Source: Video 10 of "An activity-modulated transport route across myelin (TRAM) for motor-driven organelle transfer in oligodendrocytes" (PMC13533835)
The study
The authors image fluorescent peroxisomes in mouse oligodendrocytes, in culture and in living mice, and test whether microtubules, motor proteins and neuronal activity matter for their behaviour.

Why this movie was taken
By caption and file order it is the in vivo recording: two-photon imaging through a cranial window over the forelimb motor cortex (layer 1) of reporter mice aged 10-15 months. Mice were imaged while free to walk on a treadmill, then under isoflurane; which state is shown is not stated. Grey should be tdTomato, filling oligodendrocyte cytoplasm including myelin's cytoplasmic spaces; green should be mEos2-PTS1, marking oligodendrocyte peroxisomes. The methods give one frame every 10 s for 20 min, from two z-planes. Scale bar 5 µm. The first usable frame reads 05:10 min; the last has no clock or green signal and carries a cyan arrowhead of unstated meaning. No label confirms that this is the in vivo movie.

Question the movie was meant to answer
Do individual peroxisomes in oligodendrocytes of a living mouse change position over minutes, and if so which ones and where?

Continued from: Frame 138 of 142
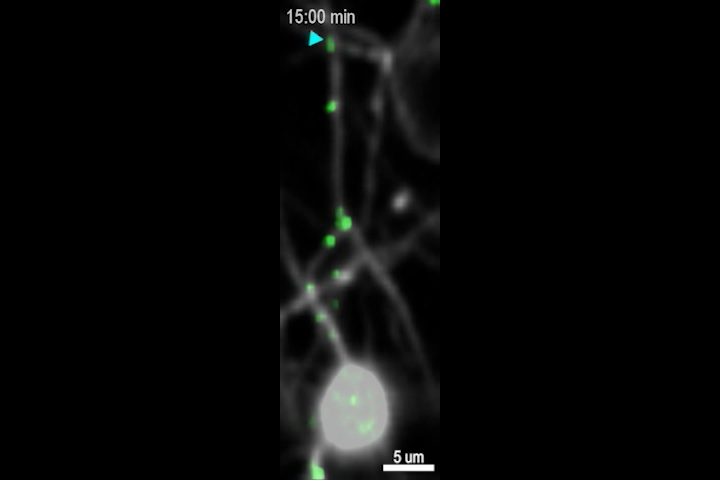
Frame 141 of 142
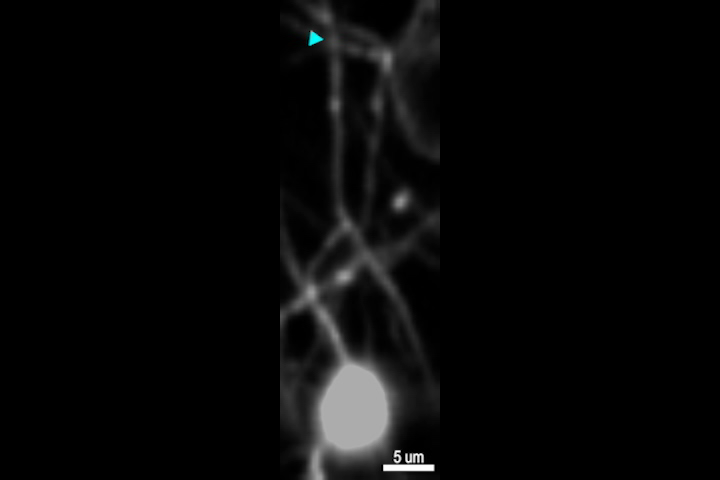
The peroxisomes have not vanished: every mEos2-PTS1 signal disappears at once, with the clock, so this is an anatomical view without the peroxisome marker. The same tdTomato picture has lain unchanged under every earlier frame, so it is a fixed reference. It shows the route but cannot report drift, focus or changes of the cell during the recording.

The branch runs without a visible break from the first branch point to the junction and into the putative sheath, strengthening that connection, although crossing in depth is still possible. The sheath also continues beyond the arrowhead, so the last peroxisome seen had not reached a visible end.

The first branch point, the junction and the sheath resident's site have brighter or wider tdTomato. The branch resident's site is only slightly thickened, and the two empty sites where the traveller paused, midway in the branch and just inside the sheath, show no swelling. Wider cytoplasm may help peroxisomes park, but a pause does not need it; marker bleed-through could contribute.

For this cell, the answer is that most process peroxisomes stay parked while one, or a relay, probably travels outward intermittently, and a few others probe locally without leaving.

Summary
An oligodendrocyte supports distant myelin through thin processes, and peroxisomes placed along them could provide local lipid metabolism and peroxide handling. From 05:10 to 15:00, most peroxisomes in the processes and putative sheath kept their sites while flickering in brightness. Somatic clusters rearranged, although focus changes blur their identities.

Against this parked background, one peroxisome, or a relay of several, probably moved outward. It appeared in the branch at 07:30, reached a resident peroxisome by 08:40-08:50 and the branch-sheath junction by 09:50. It waited at the sheath mouth for almost three minutes, formed a strand at 12:40 and separated as a compact spot at 12:50. Further steps probably reached the sheath resident at 14:00. One organelle left that site by 14:20 and was last seen farther out at 15:00. Steps often averaged 0.1-0.3 µm/s, but waiting reduced net progress to about 0.05 µm/s. This stop-and-go pattern fits intermittent motor transport on microtubules, neither of which is labelled.

The signal at the stations changed as this route predicts. The first branch point lost more than half its mEos2-PTS1 signal from 07:30 onward. The branch resident's site gained signal only during the 08:50-09:20 visit, and the junction was about half as bright again only between 09:30 and 12:40. From about 13:40, a small projection also extended repeatedly toward the soma from a cluster in the process on its opposite side, without detaching for good.

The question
The movie answers partly. If this is the in vivo recording, at least some peroxisomes change position over minutes, while most in the processes do not. The clearest evidence is separation from the junction at 12:50 (frame 94) and from the sheath resident's site at 14:10-14:20 (frames 110-111), while neighbours stayed in place. Frames 30-57 support travel through the branch, and frames 103-107 and 114-138 support travel along the sheath. Continuous identity is not established, because organelles overlap, fade and are sampled only every 10 s. The tdTomato image is one fixed picture throughout, so only the parked peroxisomes can show that drift was small. Somatic movement is ambiguous. One short excerpt cannot give the mobile fraction, effects of wakefulness or anaesthesia, or the mechanism. Speed alone does not settle it: a COS-7 study counted only movement above 0.24 µm/s as microtubule-dependent (PMC5888202), and several steps here average less, although a 10 s average hides pauses.

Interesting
Movement often paused at sites already holding peroxisomes, some with brighter tdTomato, but it also paused for 40-60 s at two sites with neither. Occupied sites could be anchoring or handover places where either organelle can leave. In cultured neurons, overexpressing the ER-tether protein ACBD5 reduced long-range peroxisome runs (PMC6307868), so tethering is one candidate. Confidence is moderate for the pauses and low for handover. Photoconverting one mEos2-labelled peroxisome would test identity; ER and microtubule markers, with bleed-through controls, would test anchoring.

The strand at 12:40 preceded a free spot at 12:50. The remnant left behind lies where a small partner of the junction cluster had been since early in the recording, so it is probably that partner. A motor may still have pulled a tubule that fission cut, but a whole organelle smeared by scanning looks similar. Confidence is low. Faster imaging with a peroxisomal membrane marker, then reducing Drp1 or Miro1, would separate these.

All the larger tracked steps went away from the soma; movements toward it were brief retractions or short projections. This could reflect microtubule polarity or motor bias. Confidence is moderate for this track and low in general. Many unselected tracks, EB3 comet imaging and motor-specific inhibition would test it.

